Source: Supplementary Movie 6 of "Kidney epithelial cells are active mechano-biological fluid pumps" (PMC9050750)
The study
The authors grow kidney epithelial cells in a microfluidic device that measures fluid flux and hydraulic pressure across the cell layer. Alongside the device, they examine mature, polarized MDCK-II (dog kidney) monolayers on glass, an impermeable substrate on which such monolayers form fluid-filled domes.

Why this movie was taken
It is one of two time-lapse films of MDCK-II domes on glass that accompany the device experiments. It is differential interference contrast (DIC), a transmitted-light method, shown in greyscale; there is no fluorescent marker, and no drug or applied pressure is mentioned for it. There is a single panel, with one closed outline in the middle of the field; no structure is labelled in the frames. The original time step is 30 min, and the video was saved at 5 frames per second. It has 31 frames and no printed clock. Scale bar 50 µm.

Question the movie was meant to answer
How do the outline and size of an MDCK-II dome on glass behave over hours?

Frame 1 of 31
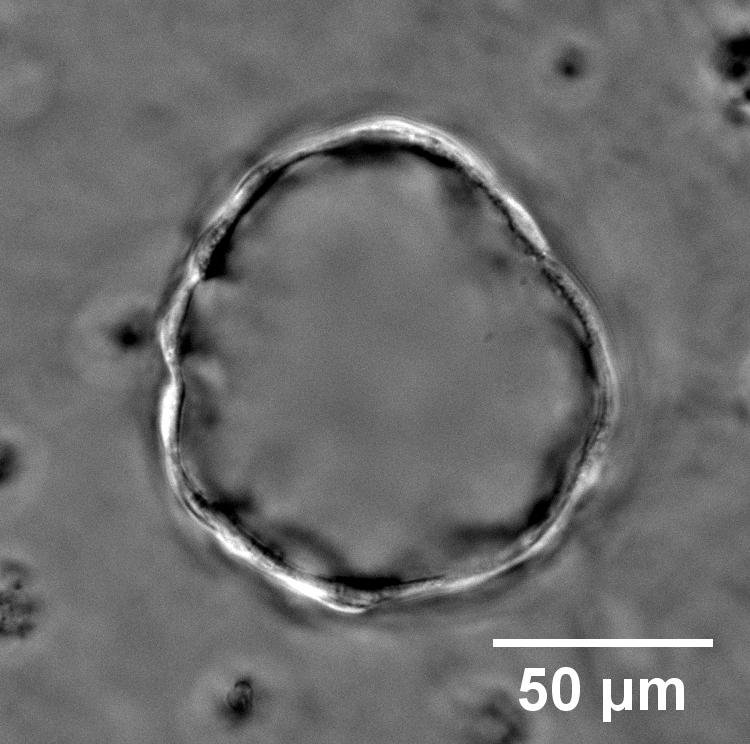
An MDCK-II dome is a blister of living epithelium: a polarized kidney cell sheet lifted off the glass by fluid it has itself transported. In these cells the apical face looks outward to the medium and the basal face looks inward to the trapped fluid. From other work, fluid pumped from the apical to the basal side inflates such domes and stretches their cells until wall tension balances the pressure [PMC10690596]; Na⁺/K⁺-ATPase on the basolateral membranes is thought to drive the salt transport that water follows, and tight junctions limit backflow. Because glass is impermeable, fluid collects under the sheet and is resisted by wall tension and by adhesion around the dome's base. Size should therefore reflect the balance of pumping, leakage, wall tension and attachment, and the film asks whether that balance holds over hours.

At the start the dome is already inflated, a continuous cell wall around a clear cavity; with its wall it measures about 105 × 113 µm in this section. The focal plane probably cuts the dome above the glass, so wall cells appear edge-on while the attached monolayer is blurred. These cells are flattened to a few micrometres, with thicker stretches that are probably cell bodies around nuclei. The outline is rounded but gently scalloped, with shallow indentations, so tension or curvature may vary between cells. One frame cannot tell whether the dome is filling, draining or steady.

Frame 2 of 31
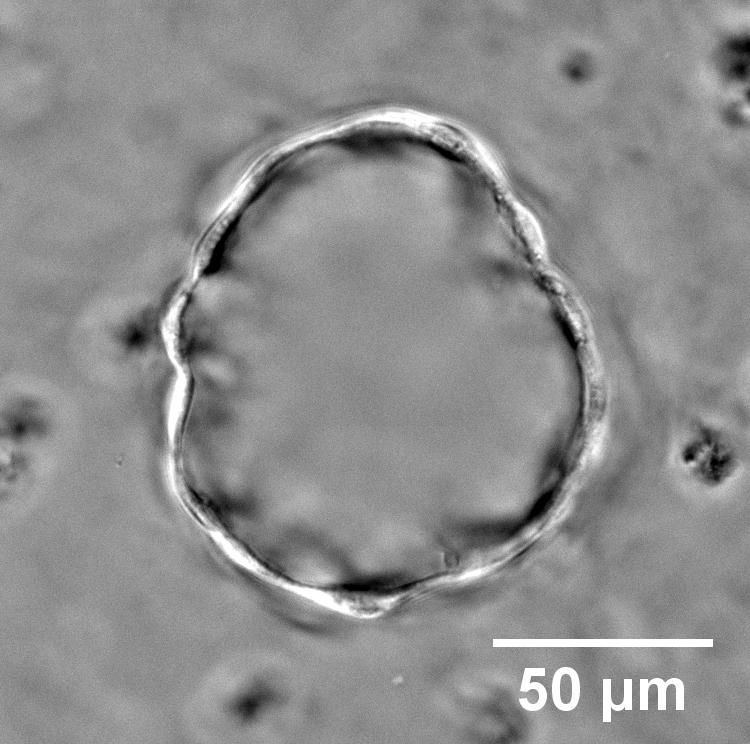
The dome stays sealed and inflated over this half hour, but its wall relaxes unevenly, as if the stretch on some cells has eased slightly. The cavity narrows by about 3 µm across while lengthening by a similar amount, so the change is mainly one of shape, with at most a small loss of cross-section. On opposite flanks the wall dips further inward, and the cells between the dips bulge more toward the medium. Along the flank with the new deep notch, the cells also look thicker and more granular, as expected if they shorten along the wall at roughly constant volume.

A slight drop in fluid pressure could let the cells round up this way, as could local actomyosin contraction; the outline alone cannot separate them. A small focus shift could also change the apparent width and thickness, so one interval does not establish draining.

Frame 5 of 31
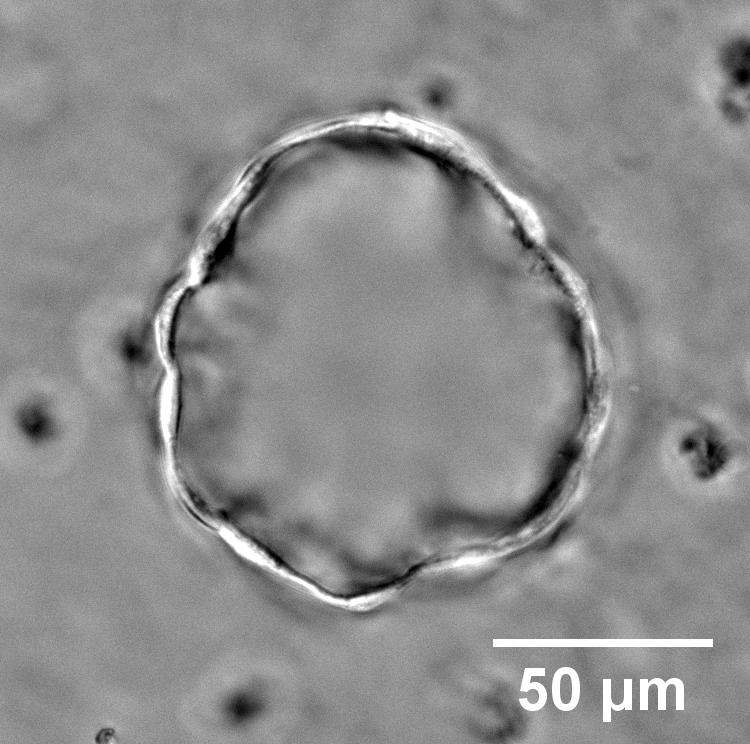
The dome holds its fluid over these 90 minutes while its wall keeps changing shape. Its cross-section widens by about 4 µm and shortens by about 2 µm, undoing the earlier narrowing, and its area stays within about 1% throughout. Pumping and leakage therefore look close to balanced at this level, although one optical section cannot give volume.

The cells change locally and out of step. The deep notch on one flank persists for about an hour, then opens out as its wall straightens, and the opposite flank moves slightly outward. At one pole, a thick, granular stretch becomes a thin, angular corner, with a sharper dip beside it. A pressure change would act on the whole wall at once, so these mixed changes fit cell-to-cell differences in tension better, probably from shifting actomyosin contraction or junctional pull. Cells moving through the focal plane could produce part of the thinning.

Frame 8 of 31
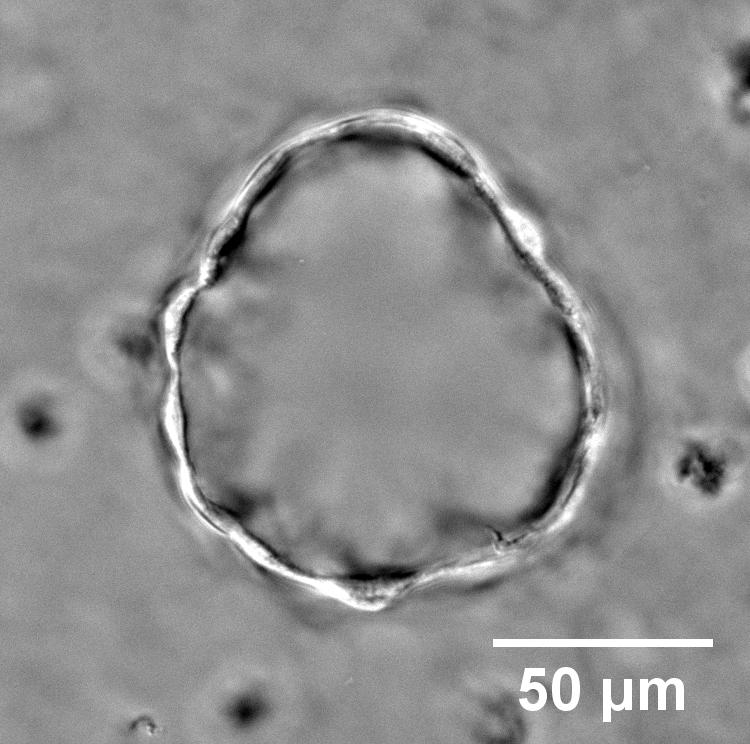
The dome stays sealed and inflated, but over these 90 minutes it gives up a little of its cross-section as well as changing shape. It first shortens by about 4 µm, then regains length while narrowing from about 105 to 101 µm. The enclosed area ends about 3% smaller, more than the roughly 1% variation between neighbouring frames. That fits a small net fluid loss, with leakage slightly ahead of pumping, but the dome could also have become taller or the plane could sit a little differently on its curved wall.

At the pole that had thinned to a corner, the wall becomes a thick, granular wedge again within half an hour and stays so. Its basal side flattens, filling the corner, probably because a cell shortens along the wall or its body slides into the focal plane. One flank straightens around a cell that bulges toward the medium. On the opposite flank, two dips persist between bulging cells; they may mark cell–cell junctions, but DIC cannot confirm that. These changes differ from place to place, so local tension is probably at work on top of any fluid loss.

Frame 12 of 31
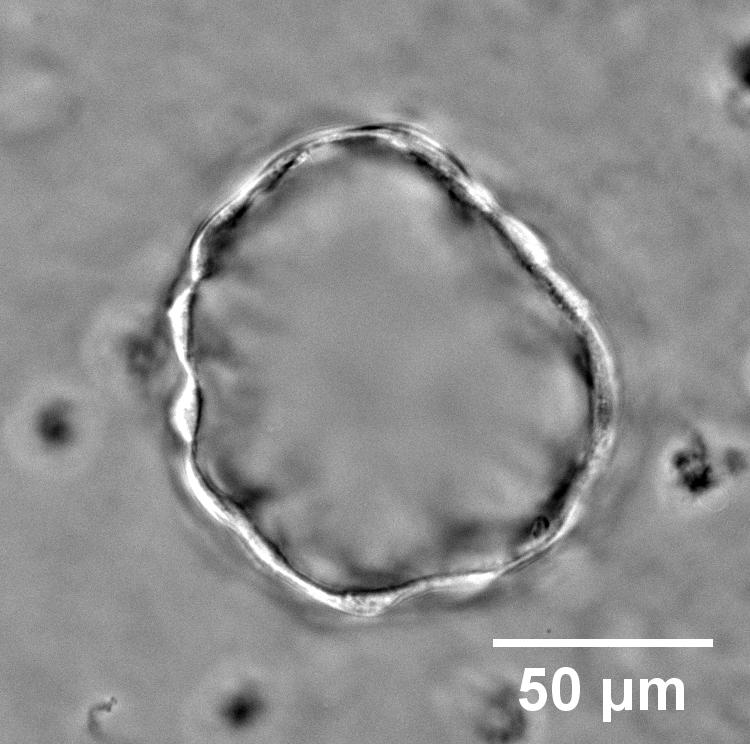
The dome stays inflated over these two hours and holds the slightly smaller size it had reached, while individual cells keep redistributing the strain in its wall. The section ends about 3–4 µm shorter and 1–2 µm wider, and its area changes by only about 1%. Pumping and leakage are therefore close to balance within this interval, but the area stays 4–5% below the start, so the earlier small loss has not been made up.

The clearest change comes in the last half hour, on the flank with the two persistent dips. One long, lens-shaped cell region becomes shorter and thickens from about 3.7 to 5.3 µm, bulging toward the medium, and the dip beside it deepens. Above it, the wall straightens and the step into the neighbouring region softens. On the opposite flank, the bulging region spreads into a longer, smoother stretch. Shortening in one place and lengthening in another fits local actomyosin contraction with neighbours yielding, better than a uniform pressure change, though a cell body moving into the focal plane could also thicken the profile. The granular wedge at the pole persists, so that configuration has now lasted for hours.

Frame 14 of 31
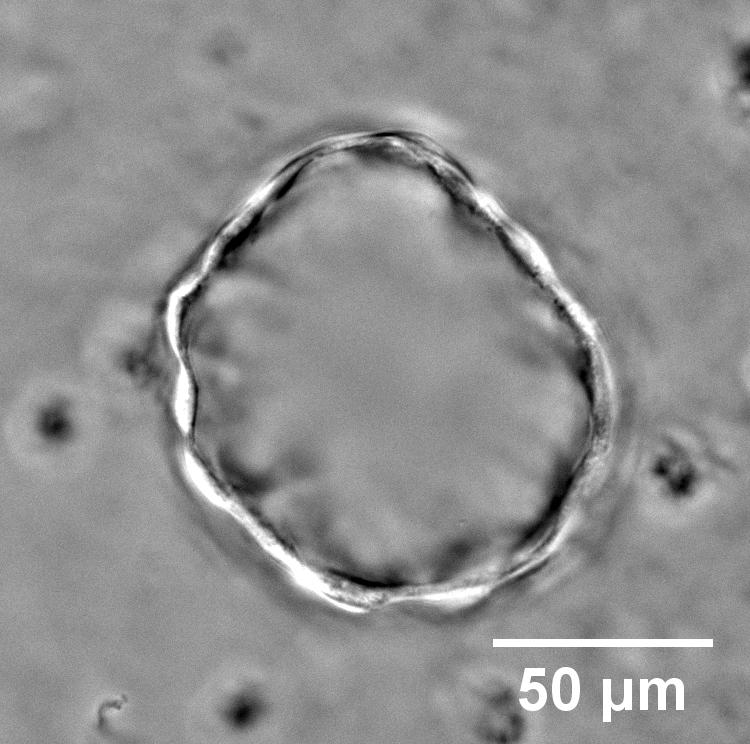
The dome stays sealed and inflated over this hour, but its cross-section slips a little further. Its length falls by about 1–2 µm at nearly unchanged width, and the area drops by another 1–3%, to about 6–7% below the start. The losses now add up in one direction over several hours, which fits leakage slightly exceeding pumping; a slow rise in dome height or a shift of the section could contribute.

The wall cells also go on trading strain locally. On the flank with the lens-shaped cell region, the step farther along the wall first sharpens into a notch. The wall beyond it then flattens inward by several micrometres, leaving an angular corner. The lens itself slims slightly, so its thickening was at least partly reversible, which suggests a transient contraction or a cell body shifting through the focal plane.

At the wedge-bearing pole, the neighbouring wall swings from an inward dip to an outward bulge, while the wedge becomes a slanted granular band. Inward movement in one place and outward in another suggests uneven cell tension, probably actomyosin-based, acting against shared fluid pressure. Doubled edges near this pole are probably wall at slightly different heights, so tilt may contribute.

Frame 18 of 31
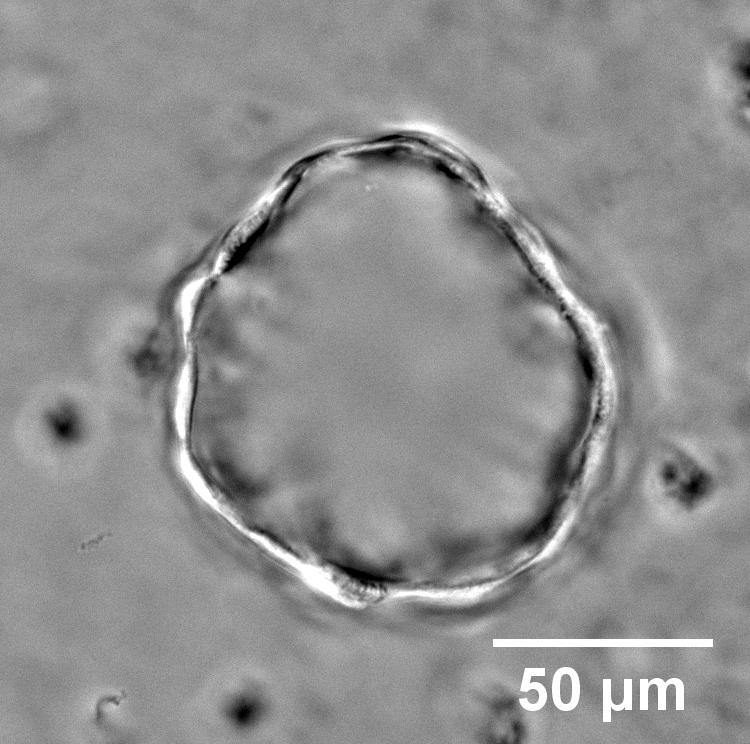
The dome stays sealed and inflated over these two hours and its slow loss of cross-section stops. It ends about 2 µm narrower and about 1 µm longer, with area steady to within about 1%, so pumping and leakage look balanced again at the slightly smaller size, and its wall cells keep exchanging strain.

On the flank with the angular corner, the corner region, which had thinned to about 3 µm, thickens again to nearly 5 µm within half an hour and forms a second lens, pinched off from the wall beyond it. The original lens, next to it, then lengthens and thins, and the wall between them straightens and becomes very thin. One region shortening while its neighbour is stretched fits local actomyosin contraction under shared fluid pressure. The stretch beyond the pinch ends thicker and more granular, perhaps as a cell body enters the focal plane.

Near the pole opposite the wedge, the smooth arc gains an angular shoulder with a shallow dip during the second hour. At the wedge-bearing pole, the recent bulge flattens and the granular band becomes a compact wedge again. A dip on the wall between the wedge and the original lens appears and largely straightens within about an hour, so these local deformations can reverse without deflating the dome.

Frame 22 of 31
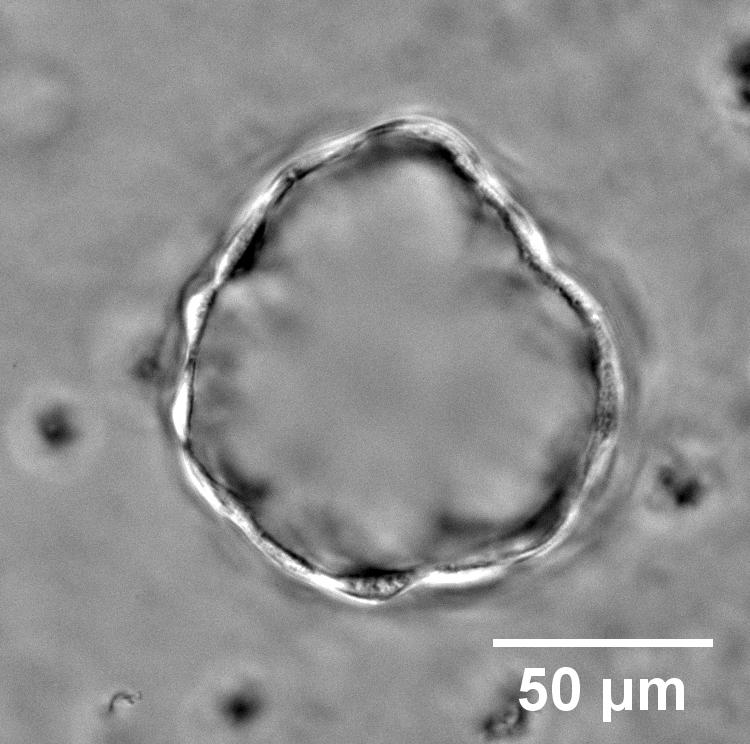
The dome holds its fluid over these two hours while its wall becomes more scalloped. The enclosed area stays within about 1%, and length within about 1 µm; the section is 2–3 µm wider only in the last frame. So the dome is neither filling nor draining visibly here: it keeps the size it had settled to, about 6–7% in area below the start.

On the lens-bearing flank, the original lens shortens and bulges toward the medium again, with a sharper dip at its edge, reversing its recent stretch. The wall between the two lenses remains drawn out to a thin thread of about 1 µm or less, near the resolution limit, as expected for cell margins stretched between two thicker cell bodies. On the opposite flank, a broad, nearly straight stretch gives way to a dip between two bulging regions during the second hour.

At the wedge-bearing pole, the granular wedge lengthens into a lens with a flat basal side and a rounded apical side, which fits a cell body spread along the wall. The neighbouring stretch briefly bulges toward the medium, with doubled edges, then flattens within half an hour. Such reversals probably reflect shifting actomyosin tension, although wall tilt through the focal plane could exaggerate this one.

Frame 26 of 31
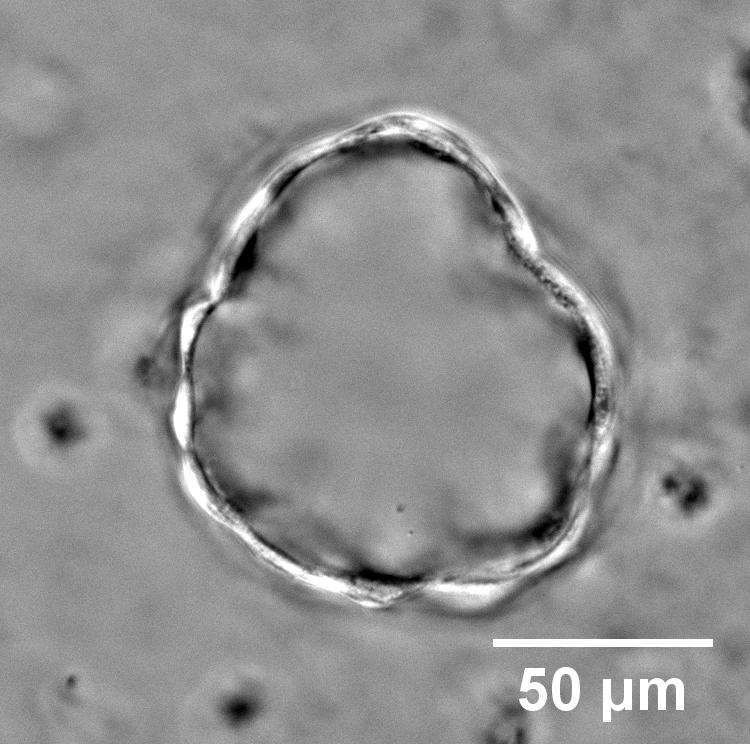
The dome keeps its fluid over these two hours, while more of its wall cells bulge separately toward the medium. The section ends about 1–2 µm longer and 2–3 µm narrower. Its area is steady for an hour and a half, then rises by about 1–2% in the last half hour. Part of that rise is simply the new cell bulge described below, but the cavity gains about 1% too, so slight refilling is possible; one frame does not establish it.

Between the wedge-bearing pole and the adjoining flank, a smooth arc splits within half an hour into two apical bulges separated by a pinch. The pinch softens slightly but persists. In the last half hour, the cell region beside the wedge thickens from roughly 3–4 to 6 µm. Its basal face stays nearly flat, so the added bulge is apical, as expected if a cell shortens along the wall or its body enters the focal plane. A simple outward push by cavity pressure should move both faces.

The dip beside the original lens deepens again, and the dip on the opposite flank shallows, then sharpens, probably as local junctional or actomyosin tension shifts.

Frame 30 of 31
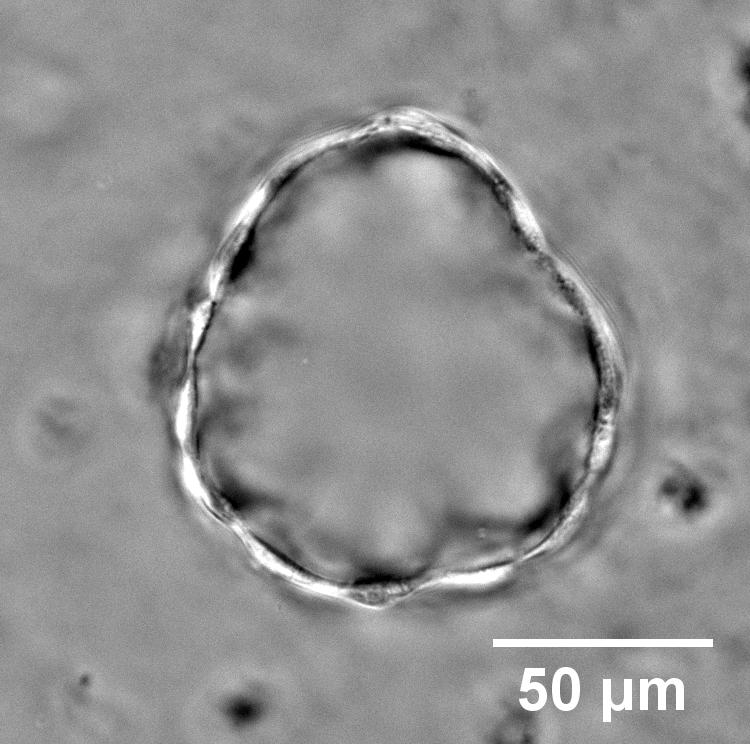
The dome remains sealed and inflated over these two hours, now more than 14 hours into the film. The section's axes end within about 1 µm of where they were and its area is unchanged or up by about 1%, so the slight gain of the previous interval is kept rather than lost. Pumping has probably edged ahead of leakage after the earlier loss, although the area is still 3–5% below the start.

Local deformations keep reversing. The cell region beside the wedge loses its apical bulge within half an hour, partly regains it, then slims again. Such repeated swings fit pulsatile actomyosin tension, though a cell body shifting through the focal plane is equally possible. Farther along, a pinch forms within half an hour between that region and the next bulge; it persists, and the wall there settles about 3 µm inward. On the lens-bearing flank, the second lens slims and its step into the wall beyond softens. The opposite flank's dip lasts for most of the interval, then nearly straightens in the last half hour. Inward movement in one place and outward in another, at nearly constant size, again points to redistributed tension as the main cause of these local changes.

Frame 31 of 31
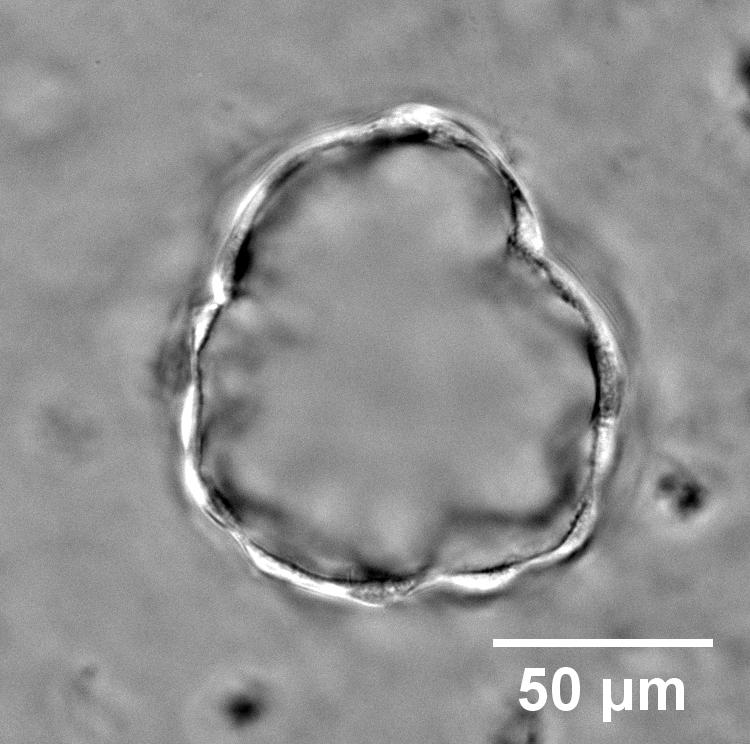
The dome ends the film, after 15 hours, still sealed and inflated. It is about 2 µm narrower and at most slightly longer than half an hour before, and its area is about 1–2% larger, while its wall becomes more deeply scalloped.

On the flank opposite the lenses, the dip that had nearly straightened returns within this half hour. The cell region beside it thickens into a granular wedge, its basal side moving several micrometres into the cavity. Inward movement against fluid pressure suggests local contraction, though a cell body entering the focal plane could add to it. The step on the lens-bearing flank sharpens too, while between the opposite flank and the wedge-bearing pole the wall rounds outward.

Over the whole film, the dome's cross-section falls slowly by about 6–7% in the first 6.5 h, holds there until about 12 h, and then regains roughly half. Pumping, leakage, tension and attachment thus keep it near one size with slow drifts, while individual wall regions deform and recover within 30 minutes to hours. Local actomyosin tension probably drives the wall changes, and in other MDCK domes actomyosin also steadies the whole: blocking myosin II often makes them unstable and contract within hours [PMC10690596]. Neither tension nor pressure is measured here, and one optical section cannot give volume.

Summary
An MDCK-II dome is a polarized kidney cell sheet lifted off impermeable glass by fluid it pumps toward its basal side. From other work, this pumping stretches the cells until wall tension balances the pressure [PMC10690596]; Na⁺/K⁺-ATPase is thought to drive it, while tight junctions limit backflow. Here the dome starts inflated and stays closed in every frame for 15 h, never collapsing or detaching. Its size drifts slowly: the cross-section shrinks by about 6–7% over the first 6.5 h, stays there until about 12 h, then regains roughly half. On top of this, the wall changes shape throughout. A granular wedge at one pole thins at 1–2 h and is back by 2.5 h. Around 5–7 h, one flank becomes angular and a cell region there thins and re-thickens into a second lens. From about 8.5 h the outline grows more scalloped, with separate apical bulges by 12.5 h and a deep notch at 15 h. Individual regions thicken, thin, dip and recover within 30 min to hours. Local actomyosin tension acting on a shared fluid pressure probably explains this, but neither was measured.

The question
The movie answers this for the outline and one section, not for volume. The outline fluctuates continually while overall size stays within about 7%. Outer dimensions are about 105 × 113 µm in frame 1, 101 × 114 µm in frame 8, 103 × 110 µm in frame 14 and 100 × 114 µm in frame 31. Relative to frame 1, the section's area is about 96% in frame 8, 93% in frames 14–25, 95–97% in frame 30 and 96–99% in frame 31. The cells thus sustain the dome with slow, small and partly reversible changes, probably slight mismatches between leakage and pumping. By contrast, the fluctuating dome in the paper's companion film loses roughly half its section within a single 30 min step, and its wall thickens all round, before it refills over hours; nothing like that happens here. Nearby debris stays about equally sharp after frame 2, so a large focus drift is unlikely, but a small one, or a change in dome height, could account for part of the slow change. One optical section of one dome, sampled every 30 min, cannot give volume, pressure or faster fluctuations.

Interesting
1. Some dips return to the same sites. The flank opposite the lenses is notched in frames 1, 26 and 31 but nearly straight in frame 14. A particular junction or contractile cell may sit there; moderately sure of the recurrence, unsure of the cause. Labelled ZO-1 and myosin II, followed by local laser ablation, would test it.

2. The dome loses cross-section slowly and then partly regains it, while the lens-bearing flank settles about 5 µm inward and the wall stays more scalloped. Leakage may briefly outpace pumping and relax the wall, or contraction may raise pressure and drive fluid out. Slow swelling and shrinking has been reported in untreated domes [PMC10690596]. Fairly sure of the area change, unsure whether volume follows. Three-dimensional volume imaging with a pressure probe, with and without ouabain or blebbistatin, would separate these.

3. A granular wedge sits at one pole from the start, thins at 1–2 h, and then stays from 2.5 h to the end, while neighbouring bulges come and go within an hour. It may be one resident cell body or successive cells; low confidence. Sparse nuclear and membrane labels would show whether the same cell stays and whether its volume is conserved.

